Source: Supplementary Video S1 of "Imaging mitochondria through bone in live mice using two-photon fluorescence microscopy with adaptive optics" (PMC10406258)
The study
The authors build a two-photon microscope with adaptive optics, in which a deformable mirror compensates for optical distortions from the microscope and from the tissue. They use it to image mitochondria in mouse brain and, through intact skull bone, in the bone marrow of living, anaesthetised mice.

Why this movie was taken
It is the time-lapse test in living bone marrow. The transgenic mouse expresses mitochondria-targeted Dendra2 (a green fluorescent protein) ubiquitously, so bright signal in this single greyscale channel reports mitochondria. No other treatment is described for this recording. Tissue distortion was corrected at one plane, 40 µm deep in the marrow of the skull, and that plane was then filmed for a total of 20 min. The file has 10 frames; the interval is not stated and no clock is printed. The field of view is given as 67.5 × 67.5 µm (512 × 512 pixels, about 0.13 µm per pixel). There is no scale bar in the frames.

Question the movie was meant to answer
What happens to the position, shape and brightness of the mitochondrial signal in living bone marrow over the recording?

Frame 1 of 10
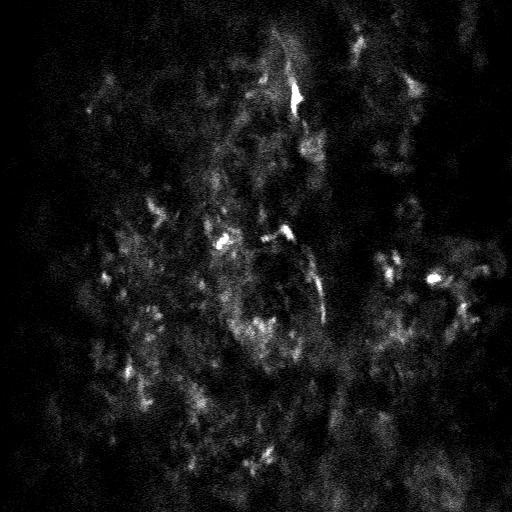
Skull bone marrow is a crowded blood-forming tissue in which haematopoietic cells, stromal cells and macrophages pack around thin-walled sinusoids. Mitochondria supply these cells with ATP and biosynthetic precursors and buffer calcium; in other cells they travel along the cytoskeleton and remodel by fission and fusion within seconds to minutes. Dendra2 sits in the mitochondria, so its signal shows where they lie and how they are shaped, but it does not directly measure membrane potential or respiration. The recording asks whether this organisation holds over 20 minutes in a living animal, where blood flow continues and marrow cells can migrate.

At the start, mitochondrial content is very uneven. Compact bright clusters, probably dense perinuclear mitochondria or heavily labelled cells, stand among cells with dim, granular signal. A thin, curved, roughly 10 µm strand borders a dark oval about as wide as a cell, and a brighter spindle-shaped body lies further along the same side. Such slender shapes would suit mitochondria squeezed into flattened endothelial or stromal cells. The dark areas could be nuclei, out-of-plane gaps or sinusoid lumens, since mature red cells lack mitochondria; without a vessel or nuclear marker I can't decide. Signal also fades toward the edges, where the optical correction may be weaker, so dimness there need not mean fewer mitochondria.

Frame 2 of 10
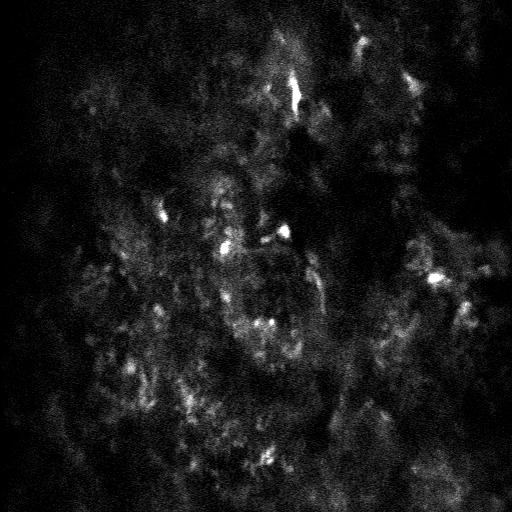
The marrow behaves as a fixed framework with mobile cells inside it. The bright spindle and several compact clusters keep their places, so sideways drift of the whole tissue cannot explain the changes between them. The spindle's body stays anchored, but a fine thread about 6 µm long, which ran from its end away from the strand, has broken up and left only a detached fragment. A resident stromal or endothelial cell or a macrophage that shifts a thin process out of the plane would look like this.

Beside it, a hazy patch of mitochondria has gone from just below the spindle, and a dimmer patch now lies about 4 µm away, alongside the spindle's lower end. Across the dark area, three bright puncta have vanished, and a faint ring has appeared next to a bright body that stayed put. The ring would suit mitochondria around an unlabelled nucleus. Haematopoietic cells probably crawled or were displaced here, but with one plane and roughly two minutes between frames (if evenly spaced), I can't tell movement from replacement. The thin strand beside the oval has dimmed and become less continuous; mitochondrial remodelling or a slight focus shift could do this.

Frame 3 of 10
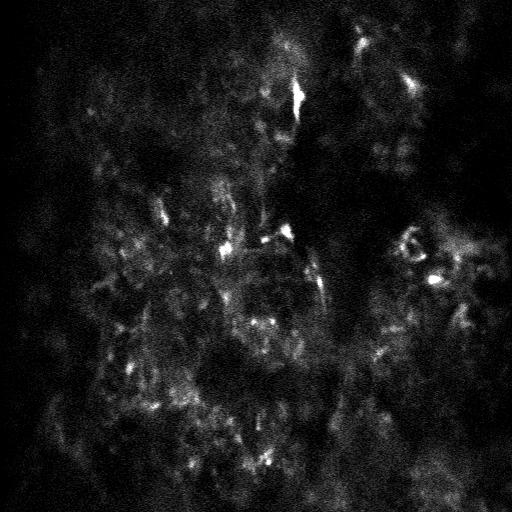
A small marrow cell, or part of one, has come more fully into the plane across the dark area. The faint ring is now a sharp, broken ring of mitochondria about 3 by 4.5 µm, shifted roughly 1.5 µm from its place in the previous frame. A second, hazier cluster about 4.5 µm wide has brightened some 6 µm from the ring, on the other side of the bright body. That body barely changed, so a general focus shift is unlikely; cells probably moved or turned around it. The ring's dark centre, only about 2 µm wide, is small for a whole nucleus, so this may be an off-centre slice or a curled mitochondrial network.

The hazy patch beside the spindle has gone too, leaving the gap darker and more continuous. The anchored spindle, a body that has changed from round to angular, and the thin strand all lie along one side. This arrangement would suit a sinusoid with wall or perivascular cells and passing blood cells, but no vessel marker confirms it. The strand has partly recovered, bright again along its middle, so its earlier dimming was not lasting loss.

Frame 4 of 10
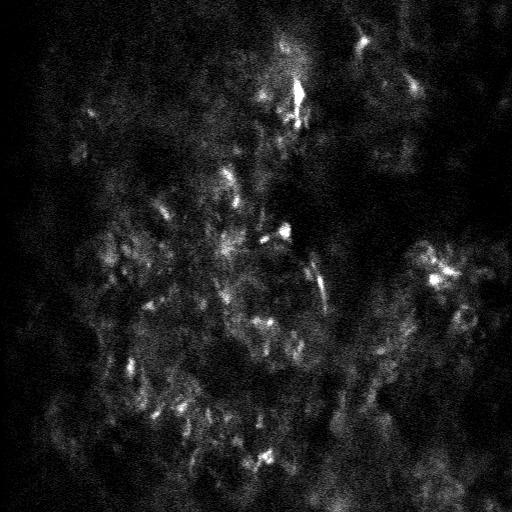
Marrow cells keep rearranging around a stable framework, now most clearly at the borders of the dark gap. The mitochondrial ring has lost its open shape and the hazy cluster beyond it has gone, while an irregular cluster now lies between their former places, against the bright body that has hardly moved. It is 4-5 µm from the ring's place and about 3 µm from the hazy cluster's, so either cell could have crawled, turned or been pushed there, and a third cell entering the plane could look the same. Just beyond, a once-irregular spot has become a small ring roughly 3 µm across.

At the spindle's lower end, fine, branched mitochondrial signal has appeared on both sides, while its upper part stays put. A neighbouring cell may be pressing against it, or the spindle cell's own processes may have shifted into the plane.

The angular body has rounded up again, so that shape change was reversible. The strand is longer and more continuous, which further supports a persistent structure whose dimming was temporary. The gap's interior still shows almost no mitochondria, as a lumen would, but this doesn't prove one.

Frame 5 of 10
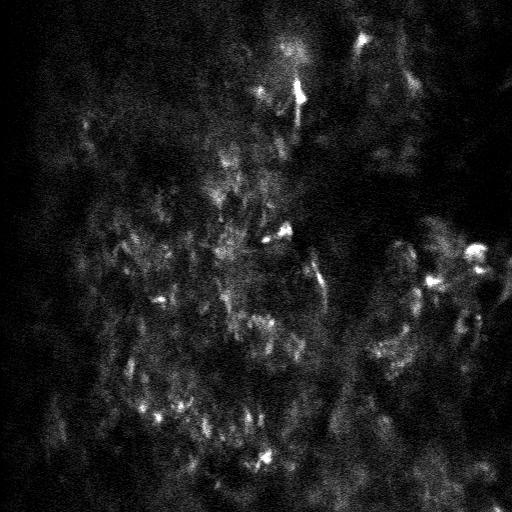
Cell turnover is now fastest on the far side of the dark gap, where marrow cells are being exchanged or reshaped around one persistent mitochondrial body. The irregular cluster beside that body has gone, leaving a hazy patch. A bright, cap-shaped mass about 3 µm wide has appeared roughly 5 µm away. Mottled, partly ring-like signal and an elongated spot nearly 4 µm long now lie between the body and the gap. Marrow B-lineage cells average about 3.7 µm/min in other work (PMC11466647), so a migrating cell could cover 5 µm in about two minutes, but the mass could equally belong to a different cell entering the plane. The nearby small ring has opened into separate segments around a wider dark centre, as a turning cell or a different slice through it would give.

On the near side, two bright bodies between the spindle and the deeper marrow have given way to hazy clusters, so exchange is not confined to one place. The branched signal beside the spindle has largely disappeared, exposing a thin tail. Its brief stay slightly favours a passing neighbour, though the spindle cell's own processes could have left the plane. The strand and the bodies near it hold position, arguing against gross drift.

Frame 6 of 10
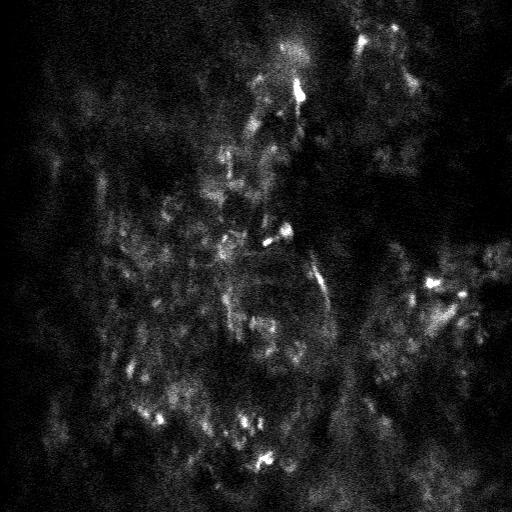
Marrow cells on the far side of the dark gap keep being exchanged or reshaped, and this is still the most changeable site. The cap-shaped mass lasted only one frame and has gone, while a diffuse, elongated mitochondrial mass 5-6 µm long and a small bright spot now lie beyond the persistent body. That body has barely moved or changed shape, so focus drift is a poor explanation. The new mass lies roughly 10 µm from the cap. One haematopoietic cell could have crawled and stretched that far, but different cells crossing the plane are at least as likely. The elongated spot between the body and the gap has shortened to about 2 µm and stays in place.

Beside the spindle, one mitochondrial spot has gone and irregular clusters now run along its flank, which again suggests mobile neighbours around an anchored cell. The spindle's tail is fainter and more broken.

The strand now continues faintly farther around the oval. A flattened lining cell lying more fully in the plane would look like this, though mitochondrial extension is possible. The gap still contains almost no mitochondria.

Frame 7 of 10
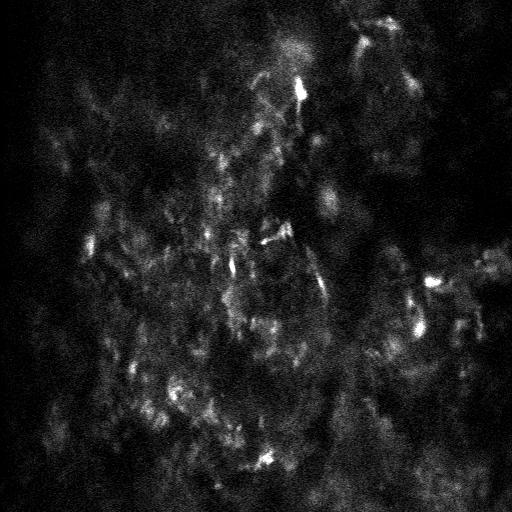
A mitochondria-containing cell, or part of one, now lies inside the dark gap, which had looked almost empty. Its signal forms a diffuse oval roughly 3 by 4.5 µm, beyond the upper end of the strand, and a much smaller spot has brightened in the gap just past the spindle's tail. A white blood cell slowed or stuck in a sinusoid could look like the oval, blurred by motion or lying slightly out of focus. A cell crawling through marrow would fit too, so the gap's identity stays open.

On the far side, the elongated mass and the small spot near it have gone. A bright head has appeared about 3 µm from the mass and about 6 µm from the unmoved persistent body. The spot that already lay between that body and the gap now joins it as a tail. The mass may have contracted and turned against a neighbour, or another cell replaced it.

The round body near the strand has become forked, and the thin bridge that already linked it to its neighbouring spot is brighter. This suggests reshaping or a different slice through one cell rather than mitochondrial fusion. The strand's faint extension has largely faded, making lasting mitochondrial growth there unlikely. The spindle remains anchored.

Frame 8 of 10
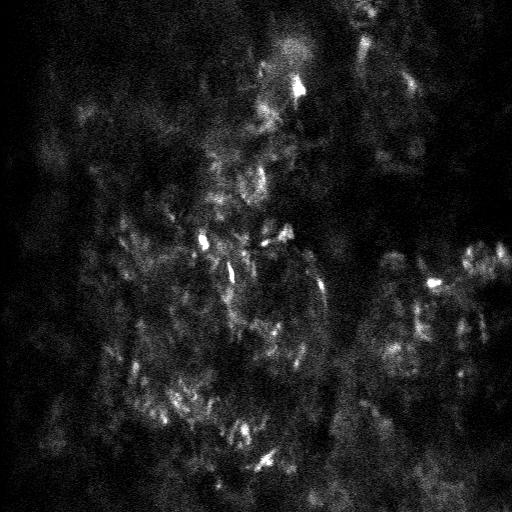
The cell in the dark gap was only a brief visitor: its mitochondrial oval has gone within one interval, and the small spot past the spindle's tail has faded with it. The faint haze near the strand's upper end was there before the visitor and is not its remnant. A blood cell carried off, a crawling cell or one leaving the plane would all fit, but a cell firmly lodged in this plane is now unlikely.

At the gap's border, below the spindle, a cup of mitochondria about 3.5 by 5 µm has appeared, brightest on the gap-facing side, as if wrapped around a nucleus or other unlabelled centre. The visitor could have reached it, some 10 µm away, but another cell turning into view is equally plausible.

On the far side, the tailed body has dimmed and opened into a bracket, while a neighbouring cluster has brightened into separate granules. The persistent body between them holds, so cells probably turned or were exchanged locally.

The spindle stays anchored but its tail has nearly vanished, and the strand and forked body remain. These stable landmarks still argue against gross drift.

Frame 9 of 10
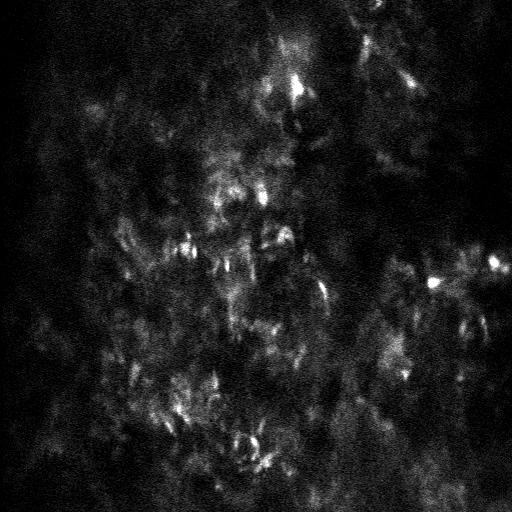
Rearrangement is now strongest in the marrow on the spindle's side of the dark gap rather than beyond it, although cells there have been changing throughout. The cup of mitochondria below the spindle has lost its open form, leaving a compact body about 1.5 by 3 µm near its gap-facing side, while an arch of mitochondria has appeared 3-4 µm deeper in the marrow, around a dark centre. One cell could have turned as a neighbour moved in, but a new slice through both would look similar. Likewise, the hazy cluster beside the anchored spindle has given way to a faint arc.

Deeper still, a single bright body has been replaced by a granular cluster roughly 2 µm away. Near the lower edge of the marrow, short mitochondrial rods arched around a bright body have become an open ring about 3 by 4 µm, some 2 µm closer to a bright body that has stayed there all along. Mitochondria may have spread within those cells, though rotation or replacement is equally possible; fission isn't shown.

Beyond the gap, the bracket has nearly faded and the granular cluster has given way to one compact bright spot, while the persistent body holds. The gap has no new visitor, but a faint curved thread 3-4 µm long is now clearer in it just below the spindle, perhaps a thin cell process.

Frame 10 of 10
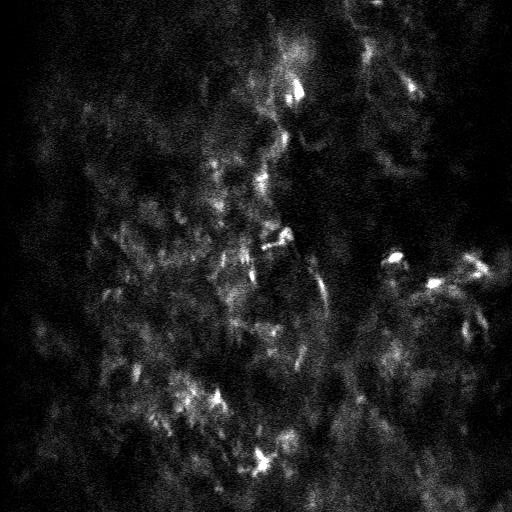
The marrow ends the recording as it began, with anchored landmarks among cells that keep changing. Between the spindle and the forked body, a wavy band of mitochondria about 13 µm long now runs along the gap's border, taking in the compact body left by the cup. With the strand, now more continuous, it nearly lines that side of the gap. This favours a flattened endothelial or perivascular cell at a sinusoid wall, newly in plane, though elongated blood-forming cells would look similar. Mitochondrial growth or fusion isn't needed to explain it. A fine thread again runs from the spindle's end away from the strand, much as at the start, so its early loss was not permanent. The faint thread in the gap is still there.

Deeper in the marrow, the arch has broken up and the granular cluster has gone. The lower ring has vanished too, so its open form was brief, and the long-lived body beside it has become larger and star-shaped; it may have taken the ring's mitochondria into its outline, or been cut at a new level. Beyond the gap, a bright cap has appeared about 6 µm from the persistent body, and an angular spot lies 2-3 µm from where the compact one was; cell turning or exchange would fit both. The brightest landmarks fill the display range, so they can't show whether Dendra2 bleached, and brightness alone can't establish mitochondrial function.

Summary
Marrow combines resident stromal, endothelial and macrophage cells with blood-forming cells that can crawl, turn and enter vessels. Their mitochondria supply ATP and, packed around nuclei or along flattened cell bodies, reveal these cells here.

The movie shows stable landmarks among changing neighbours. If frames are evenly spaced, each step is about 2 min. The spindle, the strand beside the dark oval, the body near it, the persistent body across the gap and a body near the marrow's lower edge kept their places from frame 1 to frame 10 (about 20 min), though their outlines varied. Around them, a mitochondrial ring sharpened by frame 3 (about 4 min) and lost its form by frame 4. A cap appeared only in frame 5, and an elongated mass only in frame 6 (about 10 min). A hazy oval visited the gap in frame 7. Deeper marrow changed in every interval, change was strongest beyond the gap in frames 4-6 and on the spindle's side by frame 9, and a wavy band bordered the gap in frame 10. Cell movement, turning or exchange probably explains most of this.

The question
The movie answers partly. Position: mitochondria in anchored cells ended within about 1.5 µm of where they began (frames 1-10), of which about 0.7 µm was slow drift of the whole plane, while other clusters appeared, vanished or were replaced several micrometres away between successive frames (frames 3-6 and 8-10). Shape: rings, caps and compact bodies interchanged, and even anchored signals changed outline, often reversibly. Brightness: it rose and fell locally, and signal was not lost overall. The brightest bodies fill the display range and the scaling between frames is unknown, so bleaching can be neither measured nor excluded.

One plane and coarse sampling cannot separate mitochondrial remodelling from cell movement, rotation or slight depth shifts. Marrow B-lineage cells average about 3.7 µm/min in other work (PMC11466647), fast enough to cross several micrometres between frames. Fission, fusion and mitochondrial function remain untested.

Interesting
1. Cells repeatedly changed around one nearly motionless body across the gap (frames 2-10). It could be a resident macrophage or stromal cell organising a niche. Confidence is moderate for the pattern and low for identity, since an autofluorescent deposit might also persist. Spectral imaging, a macrophage marker and fast z-stacks would test this.

2. The dark gap held one brief cell-sized visitor (frame 7), a smaller spot that brightened with it and a faint thread near the spindle (frames 8-10), and the strand and wavy band nearly line one side (frame 10). It may be a sinusoid through which a white cell passed. Confidence is low to moderate, because a thread lasting minutes would be less expected in flowing blood. An injected vessel dye, an endothelial marker and second-scale imaging would decide.

3. Anchored signals changed shape: the spindle lost its tail and ended as two adjoining bright parts, its fine upper thread vanished after frame 1 and returned by frame 10, and the lower body became star-shaped. Mitochondria may be remodelling inside stationary cells. Confidence is low, because a different slice would look similar. Photoconverting Dendra2 in one cell, with a membrane marker and z-stacks, would separate remodelling from movement.

